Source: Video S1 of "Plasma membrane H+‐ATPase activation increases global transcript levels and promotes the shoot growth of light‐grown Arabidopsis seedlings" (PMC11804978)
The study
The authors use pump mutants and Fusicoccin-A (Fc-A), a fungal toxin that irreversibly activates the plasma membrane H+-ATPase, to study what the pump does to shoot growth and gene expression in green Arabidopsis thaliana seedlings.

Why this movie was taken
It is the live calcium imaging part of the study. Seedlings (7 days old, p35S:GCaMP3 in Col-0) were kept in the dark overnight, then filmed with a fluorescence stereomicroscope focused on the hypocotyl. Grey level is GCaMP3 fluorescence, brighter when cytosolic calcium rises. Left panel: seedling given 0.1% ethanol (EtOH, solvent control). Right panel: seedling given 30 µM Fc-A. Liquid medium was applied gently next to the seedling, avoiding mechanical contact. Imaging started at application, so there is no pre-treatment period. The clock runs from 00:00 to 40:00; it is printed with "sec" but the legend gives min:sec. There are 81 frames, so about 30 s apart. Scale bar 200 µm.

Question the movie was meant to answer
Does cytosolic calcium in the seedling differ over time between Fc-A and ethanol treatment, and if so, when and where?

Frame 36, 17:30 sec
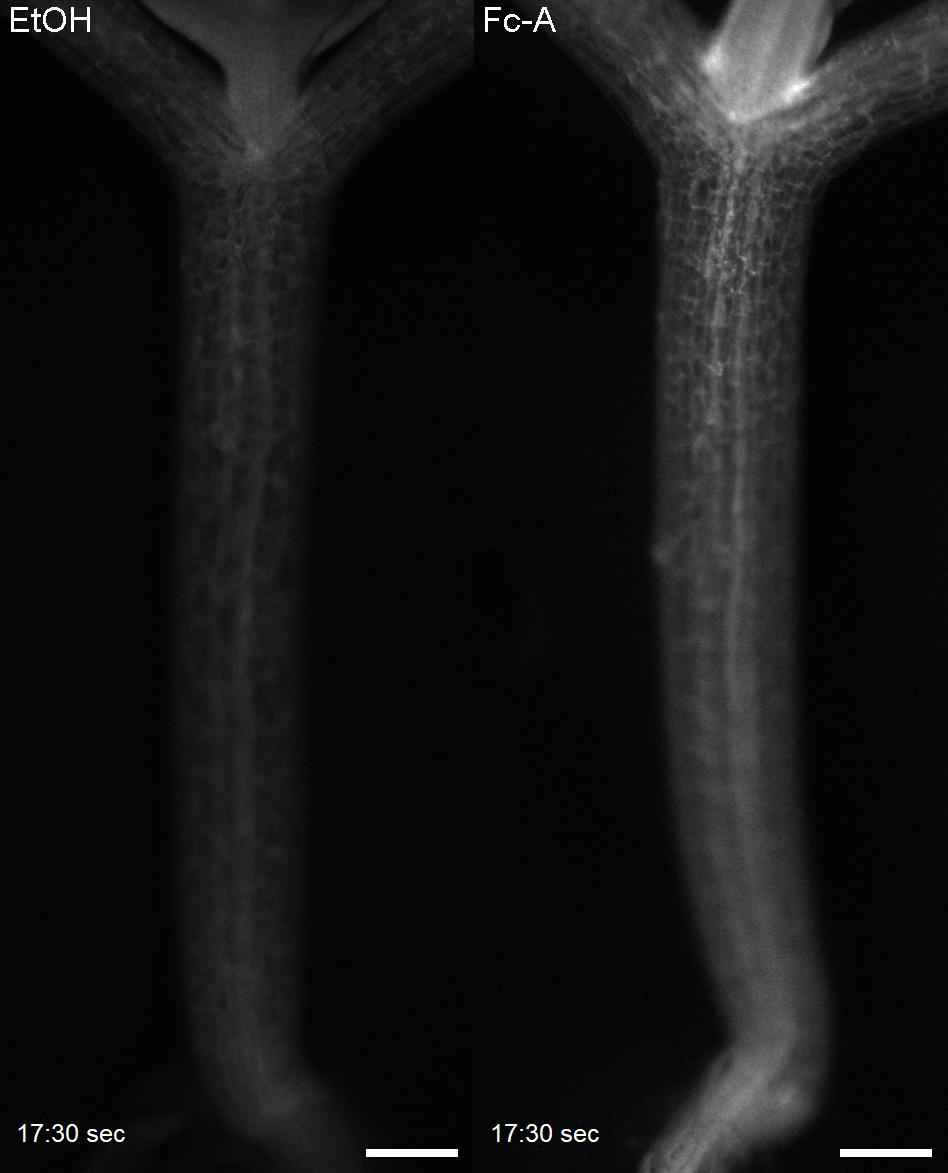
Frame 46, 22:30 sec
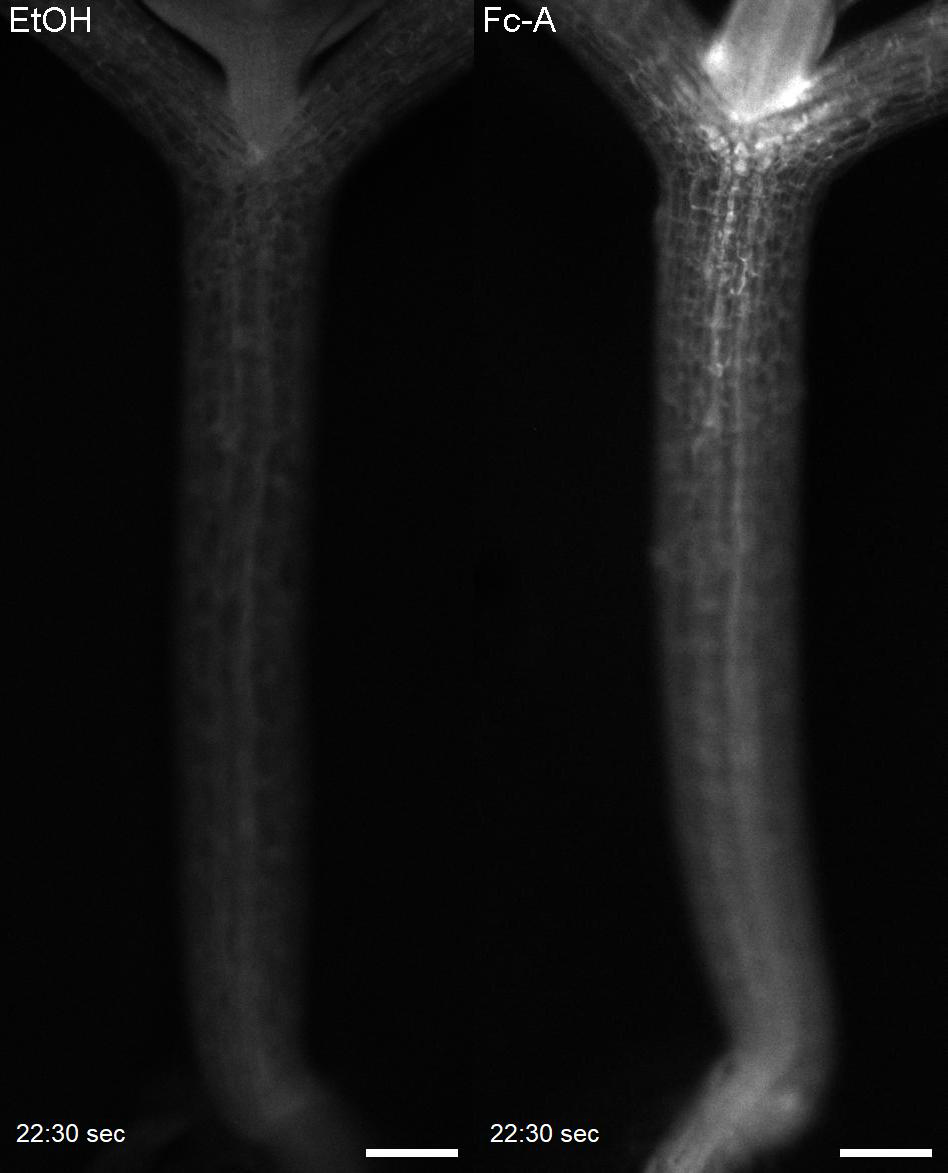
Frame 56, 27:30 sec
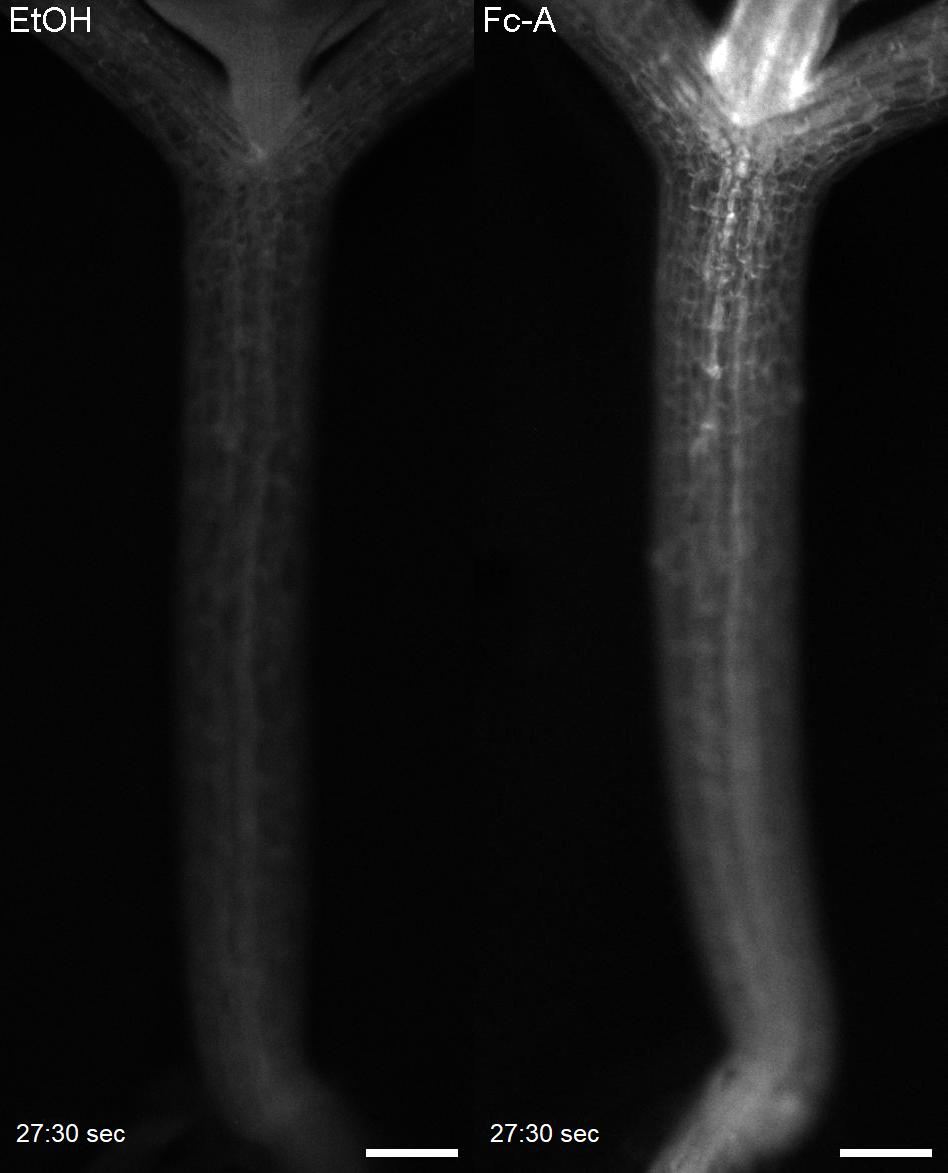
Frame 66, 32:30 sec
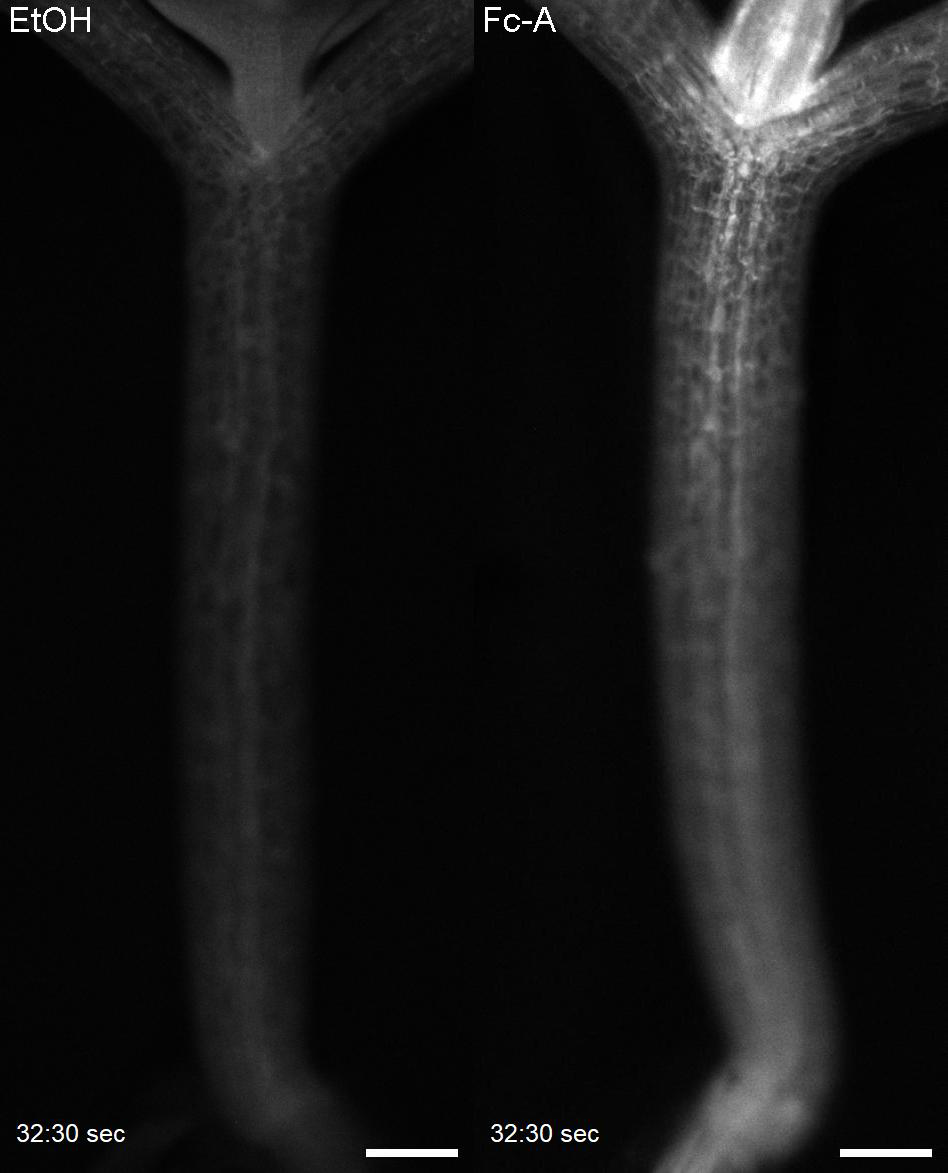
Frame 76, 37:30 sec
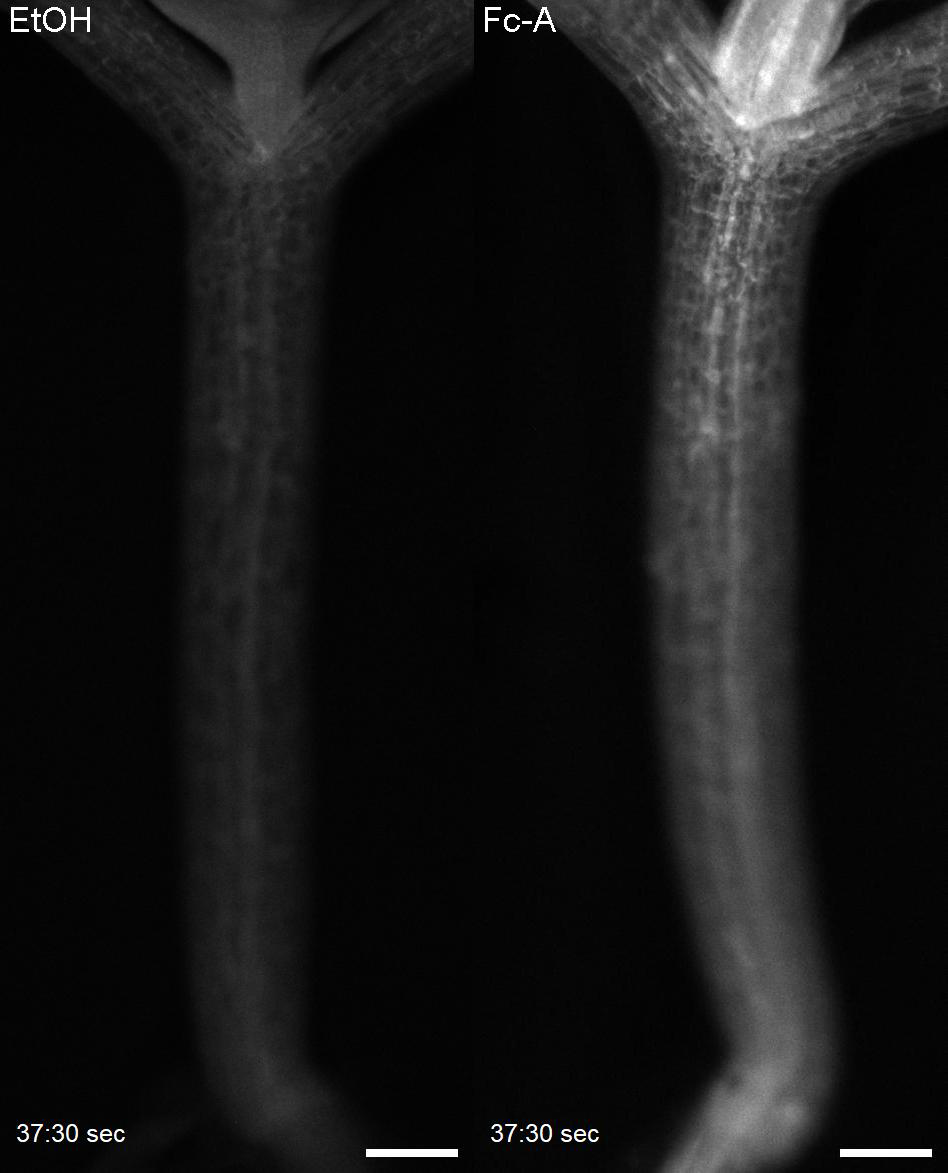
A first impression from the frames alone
A curved cell group fires repeatedly, perhaps at shortening intervals, with recruitment along its own length. Seen: the same curved outline brightens near 15:00, 22:30, 31:00, 36:30 and 38:30-40:00 while nearby outlines stay fairly sharp. In the last episode its upper end lights first (38:30) and its lower U-shaped end by 40:00. Its outline is already visible in the first minutes. Inference: an excitable patch with its own rhythm, with calcium spreading slowly through one tortuous cell or between a few coupled cells. The sinuous shape beside a strand raises the speculative possibility of a specialised cell such as a vascular idioblast, or cells where strands divide. Continuous pump activation does not by itself predict fixed pacemaker sites. Five episodes are too few to establish shortening.

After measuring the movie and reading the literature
Neighbouring stem cells flash calcium at separate times
In one seedling given a toxin that switches on the proton pump, small cell-sized spots near the top of the stem gave brief calcium flashes, a few of them repeatedly, and the "curved patch" seen firing along its length is best read as several neighbouring cells flashing at different times.

What cannot be tested here comes first. The file holds one fusicoccin and one ethanol seedling, with no pre-treatment period, no membrane marker and 30 s between frames. Cause, mechanism and cell identity stay open.

The first reader saw a curved cell group fire five times beside a vascular strand, perhaps at shortening intervals, with the signal moving along it. The flashes are real, but the curve does not fire as one unit. A U-shaped outline about 0.3-0.35 mm below the node brightens 20-30% at 22:30, 31:00 and 36:30, and 13.5% in the last frame, against noise of 2%. These share one footprint (correlation 0.44-0.93). The 15:00 flash belongs to an outline below, the 38:30 flash to a cup above, with unrelated footprints. The U is dark between 38:30 and 40:00. So three of five claimed episodes, and the end of the fifth, are the same site.

Some evidence points the other way. A small outline on the right edge fired one frame before the U in two of four episodes, and a time-joined detector merges them. Chance is not excluded (P 0.12), nor is local coupling. I put separate cells at about 0.8.

A rhythm is not established: the U's falling intervals arise by chance about one time in seven. Repetition at fixed sites is. Eighteen of 62 upper flashes lie within 7 px of at least two others, against 1.9 expected at random or 4.0 after jitter. Yet only 5 of 51 sites fired three or more times, and 44 fired once.

The patch is one of many. Counting each flash once, the treated hypocotyl has 72 and the control 6, with 2 and 0 negative excursions; the gap holds at four thresholds, and synthetic 25% flashes were recovered in both panels. Sixty of 62 upper flashes start at or after 13:30. Against a causal reading, the treated plant is twice as bright and control variation is unknown.

The paper plots only the regional mean and maximum (Figure 5), draws a gentle rise (Figure 6), and leaves open what type of spike occurs. The supplement adds nothing on single cells. The nearest work, PMC6374474, describes sporadic single-cell spikes, a few repeating, in the shoot meristem. What is left as new is the setting: hypocotyl, green seedling, fusicoccin. Counting flashes in the authors' other recordings would be the cheap next step.

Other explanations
1. One tortuous cell or coupled neighbours with calcium passing along (about 0.15). For: D then U at 45->46 and 80->81; merged by the time-joined detector. Against: D also fired without the U (32, 59), the U without D before it (63, 73-74), and outlines below and above fired alone (31, 78). Pair tests P 0.12 (D), 0.07 (upper-left site), 0.45 (below). No evidence for an idioblast or dividing strand; identity untested.
2. Focus, drift or display artefact (about 0.03). Against: small shifts, ring-normalised, 72 positive to 2 negative. Counter-evidence: local sharpness falls from about 0.010 to 0.006 over the movie, which blurs late outlines but does not produce isolated brightening.
3. Pacemaker with its own, perhaps shortening, rhythm (about 0.15 for the U). For: repeat sites exceed chance; site D is fairly regular (6.5, 7, 6, 4.5 min, CV 0.18, nominal P 0.014, shortening P 0.03; includes one weak event and was picked from several sites). Against: U irregular (P 0.29), 44 of 51 sites fired once. Repeating sites are shown; rhythm is not.
4. Plant-to-plant variation, wetting, wounding or blue excitation rather than Fc-A (about 0.45). One control seedling cannot exclude it.
5. pH effect on GCaMP3. May add to the slow rise; unlikely to give 30-90 s local flashes (inference; untested).

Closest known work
Nearest: PMC6374474 (passages opened), Arabidopsis shoot meristem: spontaneous sporadic single-cell calcium spikes, a few cells spiking repeatedly, plus tissue-wide oscillations about every 22 min; blocked by LaCl3 or BAPTA. Same: isolated cells flashing, a minority repeating. Differs: meristem, spikes mostly 1-5 s, no pump activator. Left as new: such flashes in the upper hypocotyl of a green, fusicoccin-treated seedling.
PMC13150291 (commentary, opened): spontaneous repetitive oscillations in guard cells; different cell type. The Grenzi paper it discusses was not found in the search and not opened.
PMC8592504 (opened): flg22-induced oscillations, similar in four regions.
PMC7503278 (opened): root cell-type GCaMP3, stimulus-induced oscillations.
PMC11548685 (opened): low pH and whole-seedling calcium over hours.
PMC7312177 (abstract only): hyperpolarisation-activated calcium channels, a possible route.
Fusicoccin searches returned no cell-resolved hypocotyl calcium imaging; the search covers only open papers.

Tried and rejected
First script failed on an import. Rejected: one patch including frames 31 and 78; continuous spread 38:30-40:00; focus or drift; shortening as established. My first total of 85 vs 7 counted frames, not flashes; replaced by 72 vs 6 onsets. In a check the negative count became 2 rather than 1. The cup ROI is only 25 px, so its second event (frame 60, 5.8 SD) is less secure. Flashes under about 25% are mostly missed. Sites were grouped by overlap, so a cell lit in different parts could be split, inflating the once-only count.

